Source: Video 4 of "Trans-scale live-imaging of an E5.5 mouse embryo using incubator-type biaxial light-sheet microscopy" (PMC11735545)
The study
The authors build a two-axis light-sheet microscope inside an incubator, test which illumination settings harm cells, and use it to film living mouse embryos from embryonic day (E) 5.5 and follow their cells.

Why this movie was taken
It is part of the basic description of long-term imaging with this system. The R26-H2B-EGFP embryo expresses EGFP-tagged histone H2B in all cells, so nuclei appear bright (greyscale, 488 nm excitation). It is cultured in collagen gel at 37°C and 5% CO2; no drug or other treatment is described. These are optical sections; Video 3 is the related maximum intensity projection. Two views are shown side by side, probably the microscope's two orthogonal detection axes (vertical and horizontal), but neither is labelled. The paper calls the cell-less region inside the E5.5 embryo the cavity. Images every 6 min for 15 h; z-step 5 µm. No clock or scale bar is visible in the frames supplied.

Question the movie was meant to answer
What happens to the embryo's size, shape and internal arrangement of nuclei during prolonged imaging, and how clearly can single nuclei be distinguished in each view over time?

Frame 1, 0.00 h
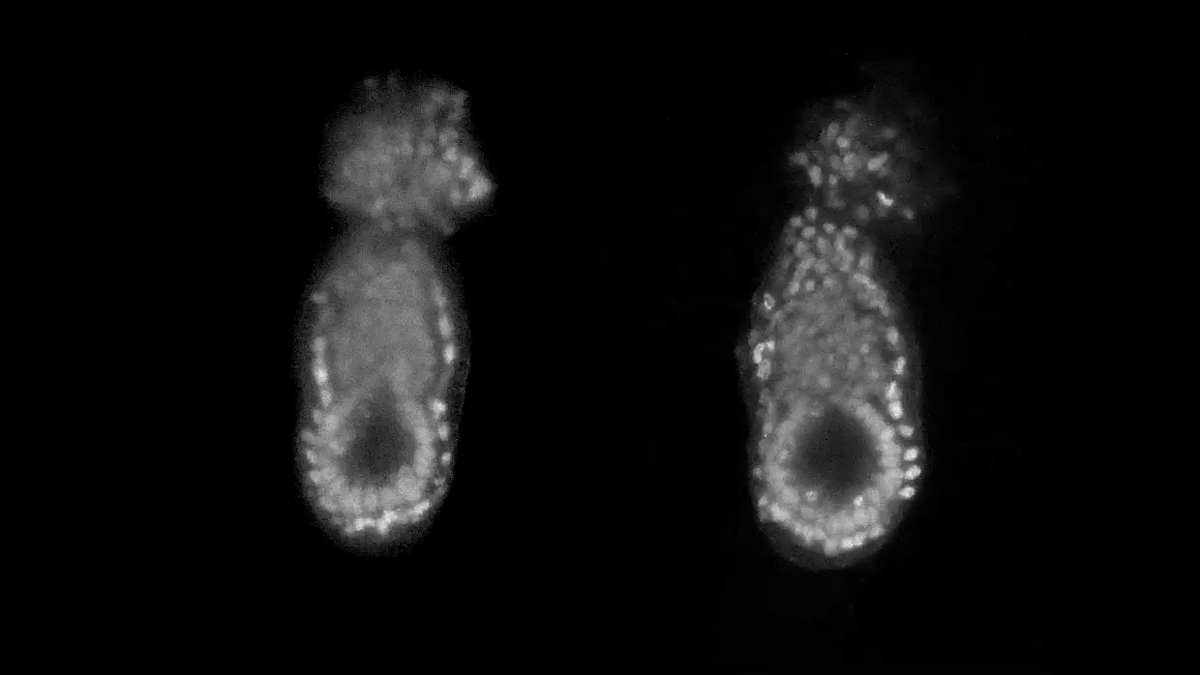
This is a mouse egg cylinder soon after implantation age, built from a few tissues that grow and signal together. The epiblast, which will form the body, is a cup-shaped epithelium around the cavity. The extraembryonic ectoderm sits above it, the ectoplacental cone caps the proximal end, and the visceral endoderm wraps epiblast and extraembryonic ectoderm, feeding and patterning them. In other work, epiblast cells at this stage divide rapidly, their nuclei moving to the cavity-facing apical side for mitosis, while distal visceral endoderm cells migrate to one side and help set the anterior-posterior axis. H2B-EGFP marks chromatin, so it reports nuclear position and division but not cell identity or borders. The experiment asks whether growth and tissue order persist through 15 h of imaging.

At the start the embryo is well organised. Crowded epiblast nuclei ring one closed cavity confined to the distal half, while the extraembryonic ectoderm is a solid mass in these sections. The visceral endoderm forms a single outer row of brighter, spaced nuclei. Two compact bright nuclei at the epiblast's cavity edge are probably dividing, though dying cells could look similar. Single nuclei are clear in the endoderm, but blur together in the thick extraembryonic core, especially in one view, probably through scattering.

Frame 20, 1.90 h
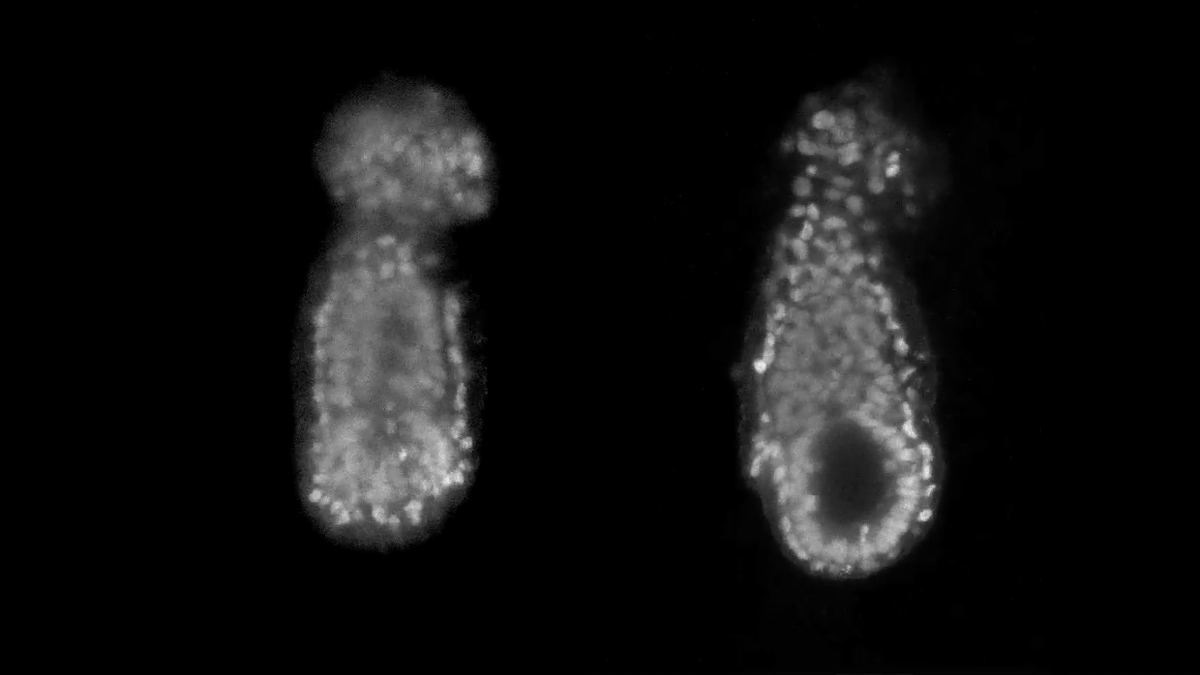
The distal visceral endoderm is probably migrating up one flank of the egg cylinder. In the open-cavity view, endoderm nuclei on that flank crowd into a patch, elongate and climb from near the distal tip toward the extraembryonic boundary. Between 0.2 and 1.8 h they cut their distance to a nearly fixed bright body beside the extraembryonic ectoderm by about 40%, while the embryo's tip does not move that way, so drift alone is a poor explanation. This movie has no identity marker, but the authors' cell tracks of what is clearly the same embryo (Videos 7 to 9) run up this flank and are assigned to distal visceral endoderm. In other work these cells are columnar and move within the single endoderm sheet by trading neighbours (PMC4216468).

The epiblast keeps its layer and an open cavity, and transient compact nuclei at the cavity edge fit continued apical mitosis. In the other view the cavity fades from the section over about 1.7 h as a dim core appears in the extraembryonic ectoderm, so the embryo has probably shifted or turned relative to that plane. Collapse is unlikely, as the first view stays open.

The fixed bright body persists for over an hour, more like a dying cell than a mitosis.

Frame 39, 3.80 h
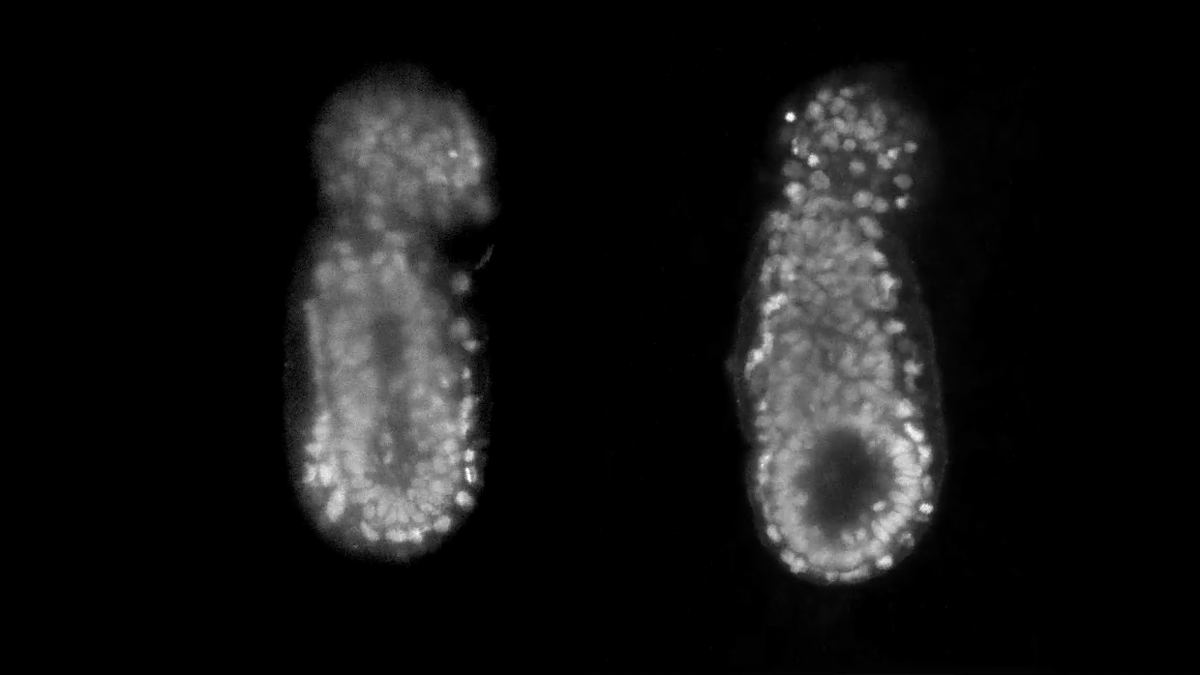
The migrating distal visceral endoderm seems to reach the border of the extraembryonic region. Its crowded patch continues proximally to about 2.5 h, flattens into the row near the boundary and is no longer distinct by 3.8 h. This fits cells stopping or spreading there, although they may also have left the section.

The epiblast remains a polarised epithelium. In the view that had lost the cavity, a narrow lumen reappears between about 2.5 and 3.8 h, and distal epiblast nuclei point toward it like a cup of columnar cells, which supports a shift through the section rather than collapse. The extraembryonic ectoderm in this view holds its own dim slit, as dark as the epiblast lumen but separated from it by a band of brighter tissue. It may be a separate cavity forming, yet the other view still shows mostly solid tissue, so this is unproven.

In the ectoplacental cone, cells divide nearly together: at 2.2 to 2.5 h three chromatin bars each split into a pair of bodies, as expected of anaphase. Most of these loosen again, but one stays compact and bright for over an hour, so that cell may be dying.

Compact nuclei come and go at the epiblast's cavity edge, consistent with apical mitosis. On the flank, one visceral endoderm nucleus resolves into two parallel bars, probably anaphase.

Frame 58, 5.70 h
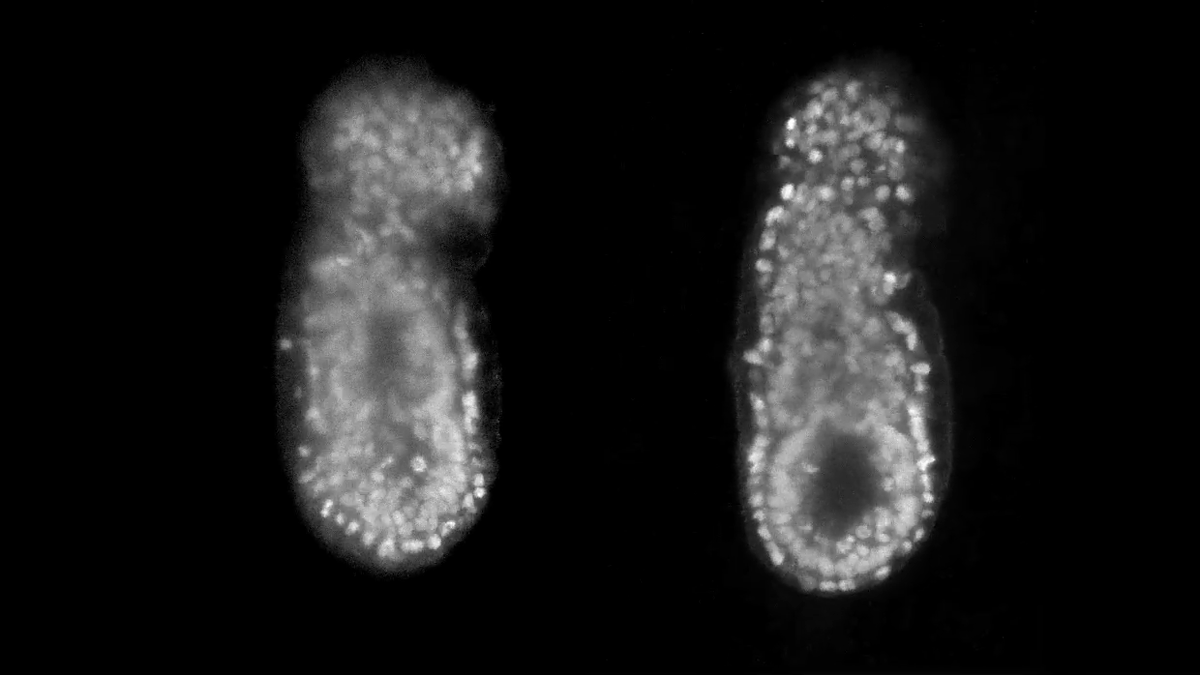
The epiblast divides in a burst at its cavity surface while the egg cylinder keeps its layers. In the open-cavity view, short chromatin bars and hollow rings line the lumen from about 4.8 to 5.4 h, changing position between frames, as expected of metaphase plates seen edge-on and along the spindle axis; rounded nuclei gather on the distal edge by 5.7 h. In the other view, a round nucleus at the lumen becomes a hollow ring of chromatin by 5.7 h, probably prometaphase or metaphase.

The visceral endoderm divides too. Beside the extraembryonic ectoderm two nuclei condense at 3.9 to 4.2 h, and the chromatin of one separates into two parallel bars by about 4.3 h, which is probably anaphase. An isolated bright body outside the opposite flank instead persists from about 4.7 h, so it is more likely a shed or dying cell, or a parietal endoderm remnant.

The extraembryonic ectoderm shows dim gaps in both views, but no clear lumen has opened, and in one view its dim core remains separated from the epiblast lumen by brighter tissue. That distal lumen narrows as its epiblast nuclei look rounder, probably because the section cuts the wall obliquely. The embryo becomes slightly larger, which fits growth, though drift could contribute.

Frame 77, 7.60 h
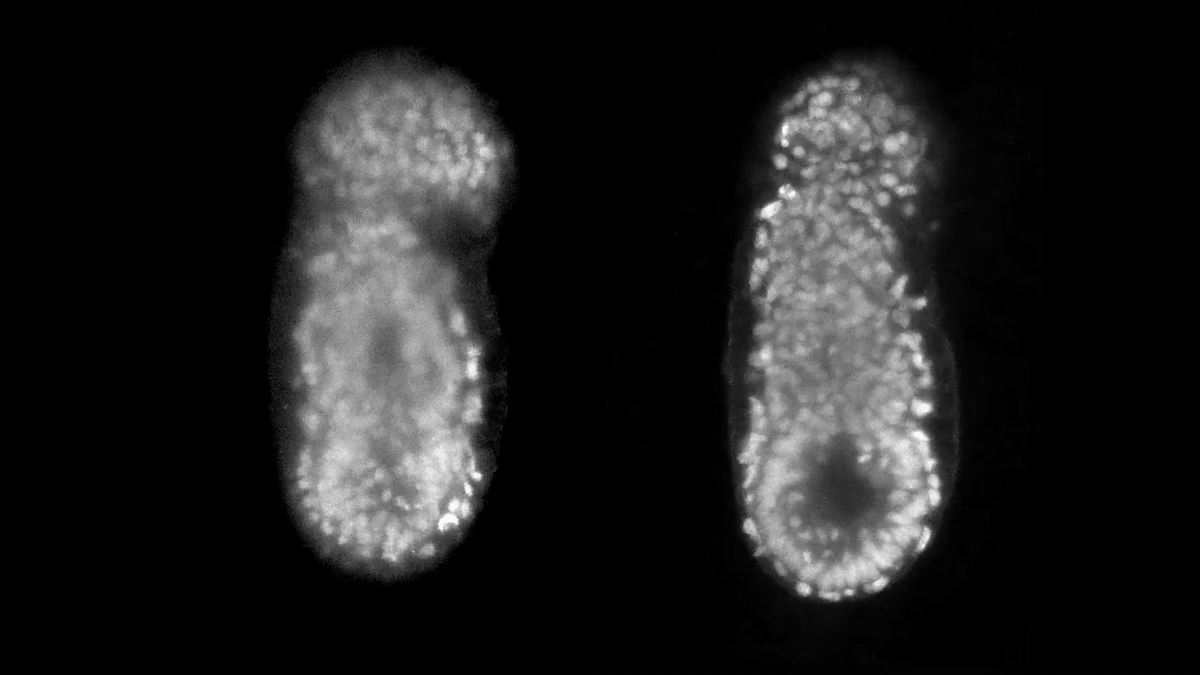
Epiblast cells keep dividing in quick succession at the apical, cavity-facing surface. Around 6.0 h several chromatin bars line the distal cavity edge. Paired bars or dots, rings and new bars follow at different positions up to 7.6 h, as expected of metaphase plates and separating chromosomes seen at various angles; one ring lasts about half an hour, most figures less. Their brief appearance argues against cell death as the main explanation.

The remaining epiblast nuclei look elongated and radially packed, set back from the lumen behind a dimmer rim that holds the mitotic figures. That rim is probably the apical cytoplasm of tall interphase cells and rounded dividing ones, which fits nuclei moving apically only to divide. A better-aligned section may also sharpen this order.

The visceral endoderm remains a single layer but is dividing. Beside the extraembryonic ectoderm a nucleus moves outside the row and condenses at 6.6 h, forms a bright bar at 6.8 to 6.9 h and fades back toward the row by 7.2 h, probably a mitosis at the outward-facing apical surface. On the distal flank in the other view, an endoderm nucleus turns into bright, irregular chromatin at 7.4 to 7.6 h, probably early mitosis.

The extraembryonic ectoderm looks solid in one view while the other keeps a dim core, so a cavity there remains unproven.

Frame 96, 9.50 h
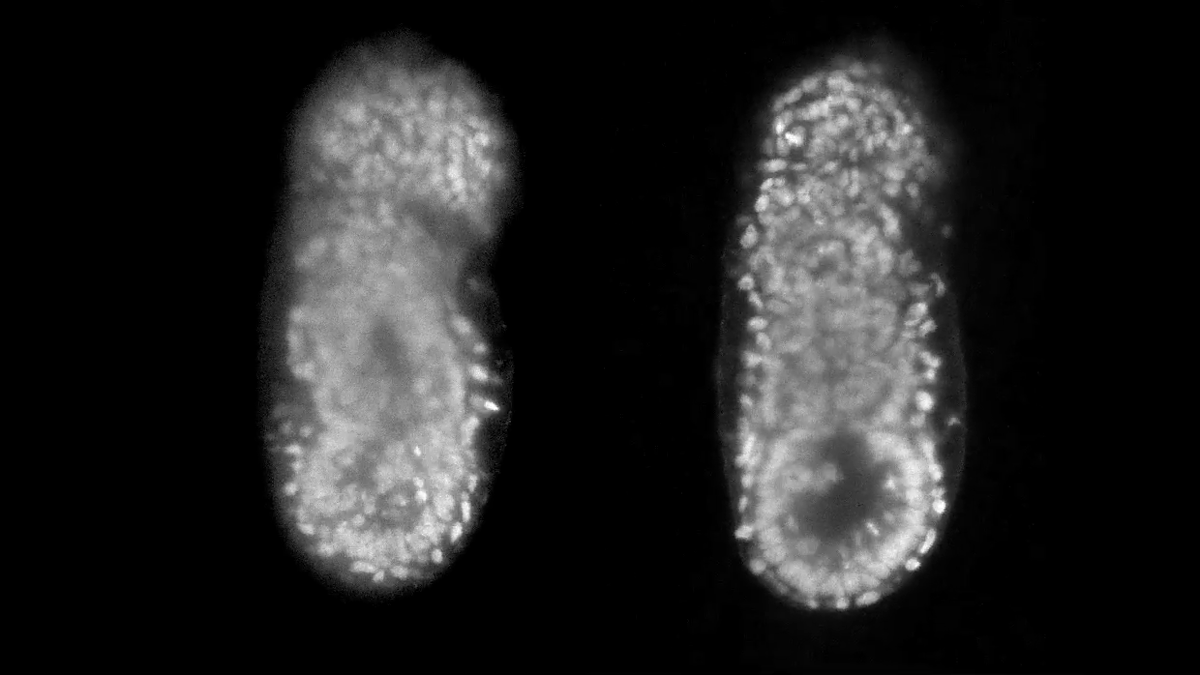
Division continues in both the epiblast and the visceral endoderm. In the open-cavity view, mitotic bars at the lumen edge at 8.2 h are followed on that side by rounded nuclei projecting into the lumen. This cluster persists from 8.6 to 9.5 h, too long for one mitosis, so it may be daughters not yet reinserted, overlapping divisions or an obliquely cut wall. By 9.5 h paired bars at the distal lumen suggest a new anaphase.

The epiblast now curves inward proximally, with a sharper boundary against the solid extraembryonic ectoderm. This may reflect stronger tissue segregation, or a better-aligned section.

In the other view, endoderm nuclei near that boundary stand outward on both flanks, so the single row is locally uneven. One dim, protruding nucleus apparently condenses by 9.2 h and looks bar-like by 9.5 h. This fits rounding at the endoderm's outward-facing apical surface for mitosis, though dying or shedding cells remain possible.

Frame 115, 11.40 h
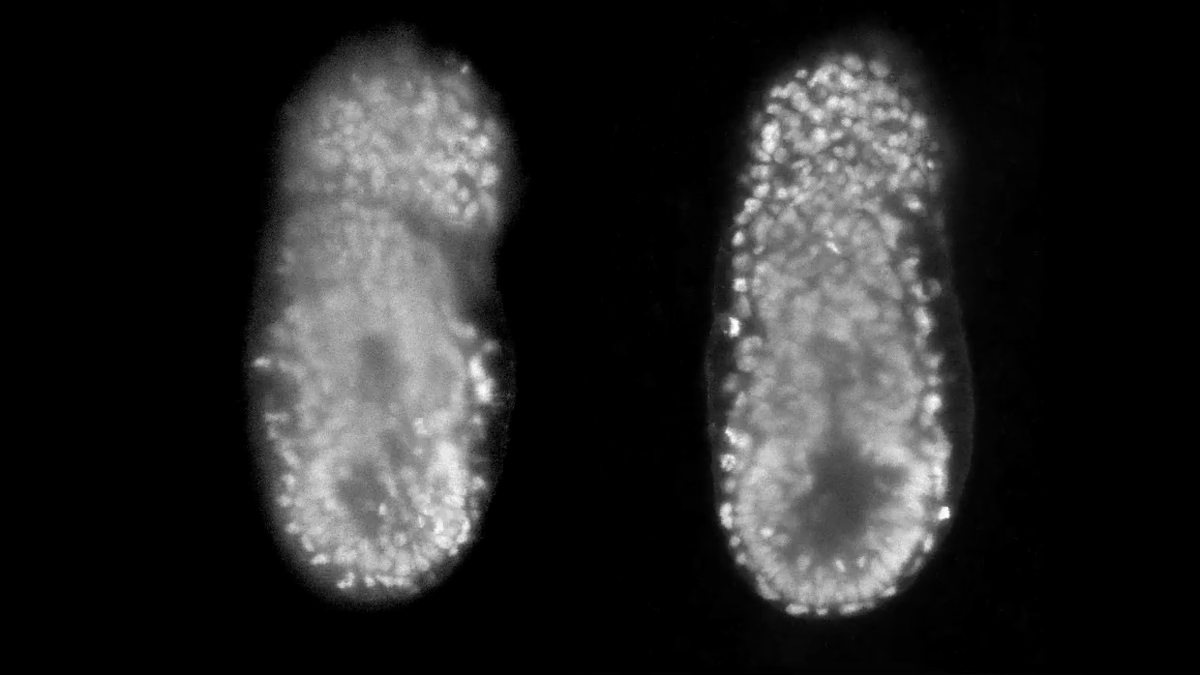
The visceral endoderm is dividing at several sites, each time at its outward-facing apical surface. On one flank a speckled nucleus outside the row at 9.6 h condenses into a bright plate by 9.7 to 10.0 h, then draws back toward the row by 10.2 h. On the opposite flank another goes from speckled at 10.5 h to a compact bar at 10.6 to 10.7 h, and further nuclei condense on both flanks from 11.1 to 11.4 h, as expected of prophase leading to metaphase.

The cavity may be linking to the extraembryonic ectoderm. In the open-cavity view, the lumen's proximal end tapers upward from about 9.7 h, and at 11.4 h a faint narrow gap joins it to a dim patch in the extraembryonic core. The gap appears within about 0.3 h, and no such link shows in the other view, which keeps its separate dim core, so a shifted section is as likely an explanation.

Epiblast mitotic figures recur at the distal lumen, especially at 9.8 and 11.4 h. The cluster projecting into the lumen lasts until about 11.1 h, which favours a bulging or obliquely cut wall over delayed daughters. The embryo widens slightly, consistent with growth.

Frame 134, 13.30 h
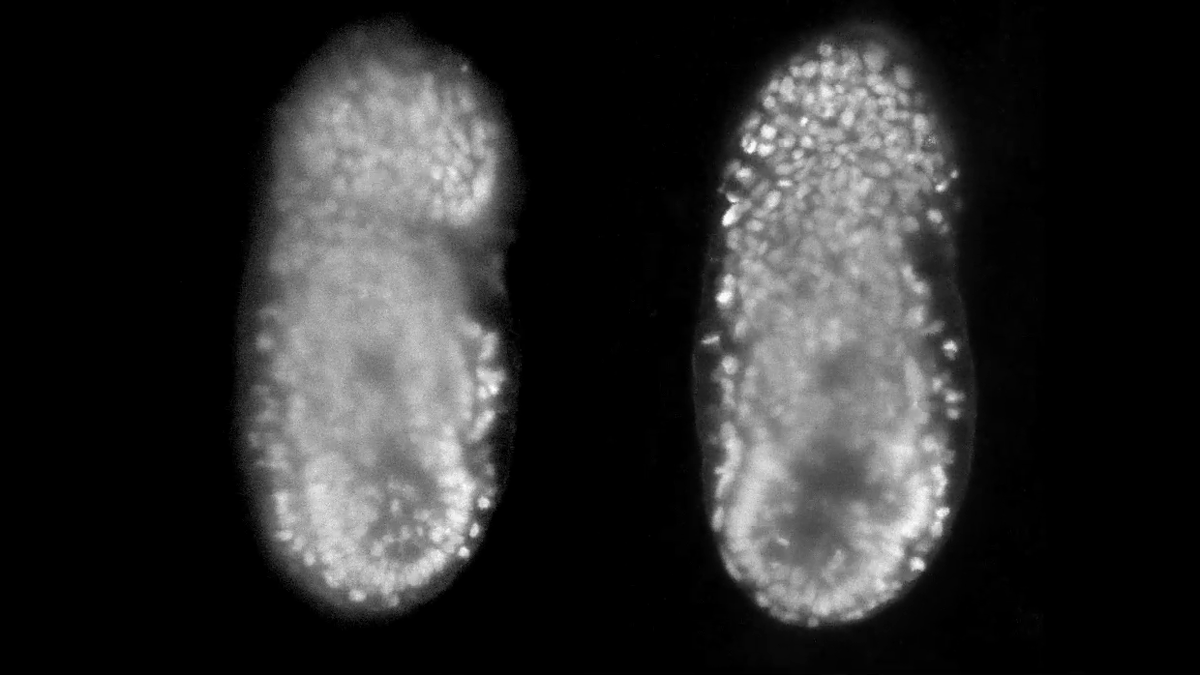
The visceral endoderm keeps adding cells, and whole divisions can now be followed. Beside the extraembryonic ectoderm, an endoderm nucleus rounds outside the row at 11.8 h, becomes a compact bar by 12.0 h and splits at 12.1 h into two parallel bars, which move apart along the layer by 12.3 h. In the other view, a bar outside the row at 12.8 to 13.0 h likewise becomes two smaller bodies by 13.1 h that sink back toward the row. These are metaphase and anaphase, so tall endoderm cells round up at the outward-facing apical surface and place both daughters within the sheet. A new plate at 13.3 h also stands across the layer.

In the epiblast, small bright nuclei keep changing at the distal lumen. Some are probably mitotic, but so many within the lumen's outline suggest an obliquely cut wall, and debris from dying cells is possible.

The extraembryonic dim patch persists in both views, but the faint link to the lumen lasts only about an hour before brighter tissue separates them again by 12.9 h. That favours a passing change of section over steady cavity extension. The ectoplacental cone looks broader, with more distinct nuclei, and the embryo slightly wider and longer, consistent with growth or a shifted section.

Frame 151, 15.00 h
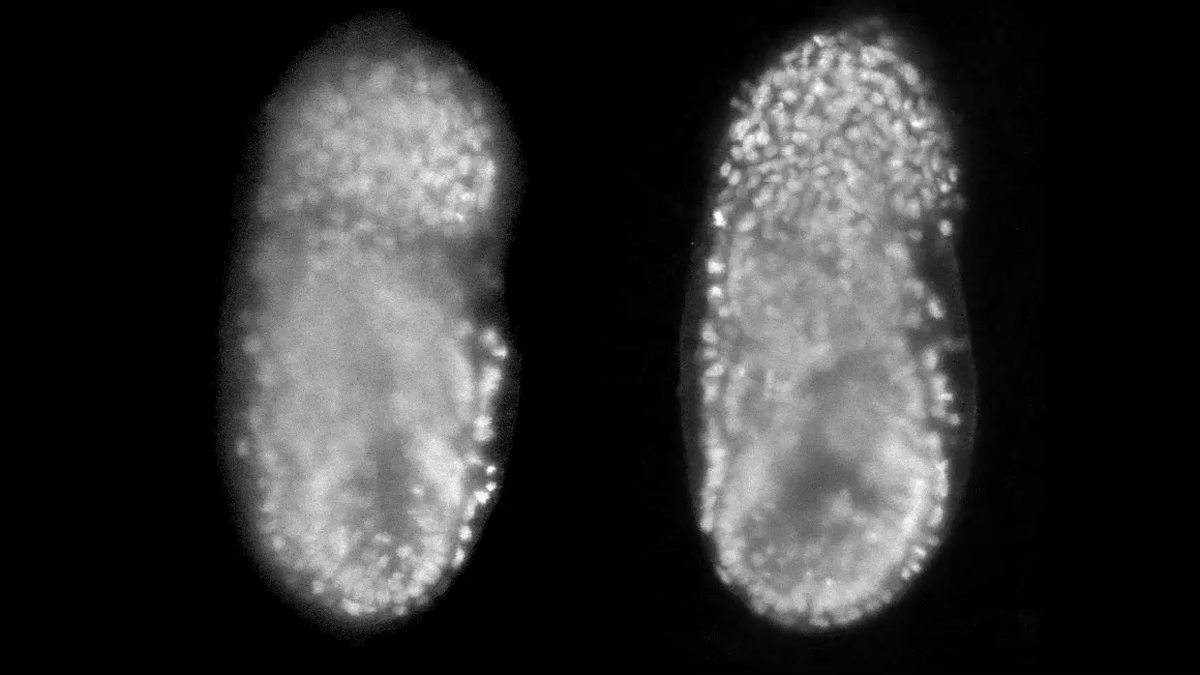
The visceral endoderm keeps dividing within its own plane. Beside the extraembryonic ectoderm, the 13.3 h plate splits into two bodies along the layer at 13.4 h. On the opposite flank an outward-lying bar at 13.8 to 13.9 h gives two bodies at 14.0 h, again one beyond the other along the sheet. Back on the first flank, a plate stands across the layer at 14.4 to 14.5 h, thickens into a double plate at 14.6 h, separates into two bars at 14.7 h and ends as two rounded nuclei in the row at 15.0 h. Such divisions enlarge the sheet without stacking it, and that flank ends as an even single row.

The epiblast lumen lengthens into a tall slit in one view, but brighter tissue still separates it from the extraembryonic core, whose dim patch there is fading. In the other view the dim patch slants and spreads, yet the tissue between it and the lumen is no dimmer than at 13.3 h, so proximal cavity extension is not supported further. A clump of nuclei within the lumen persists from about 13.9 h, so it is probably obliquely cut wall, or shed cells.

After 15 h the embryo is larger and still layered, without widespread nuclear fragmentation. Single nuclei remain clearest in the endoderm and ectoplacental cone, and blurred in the deep core.

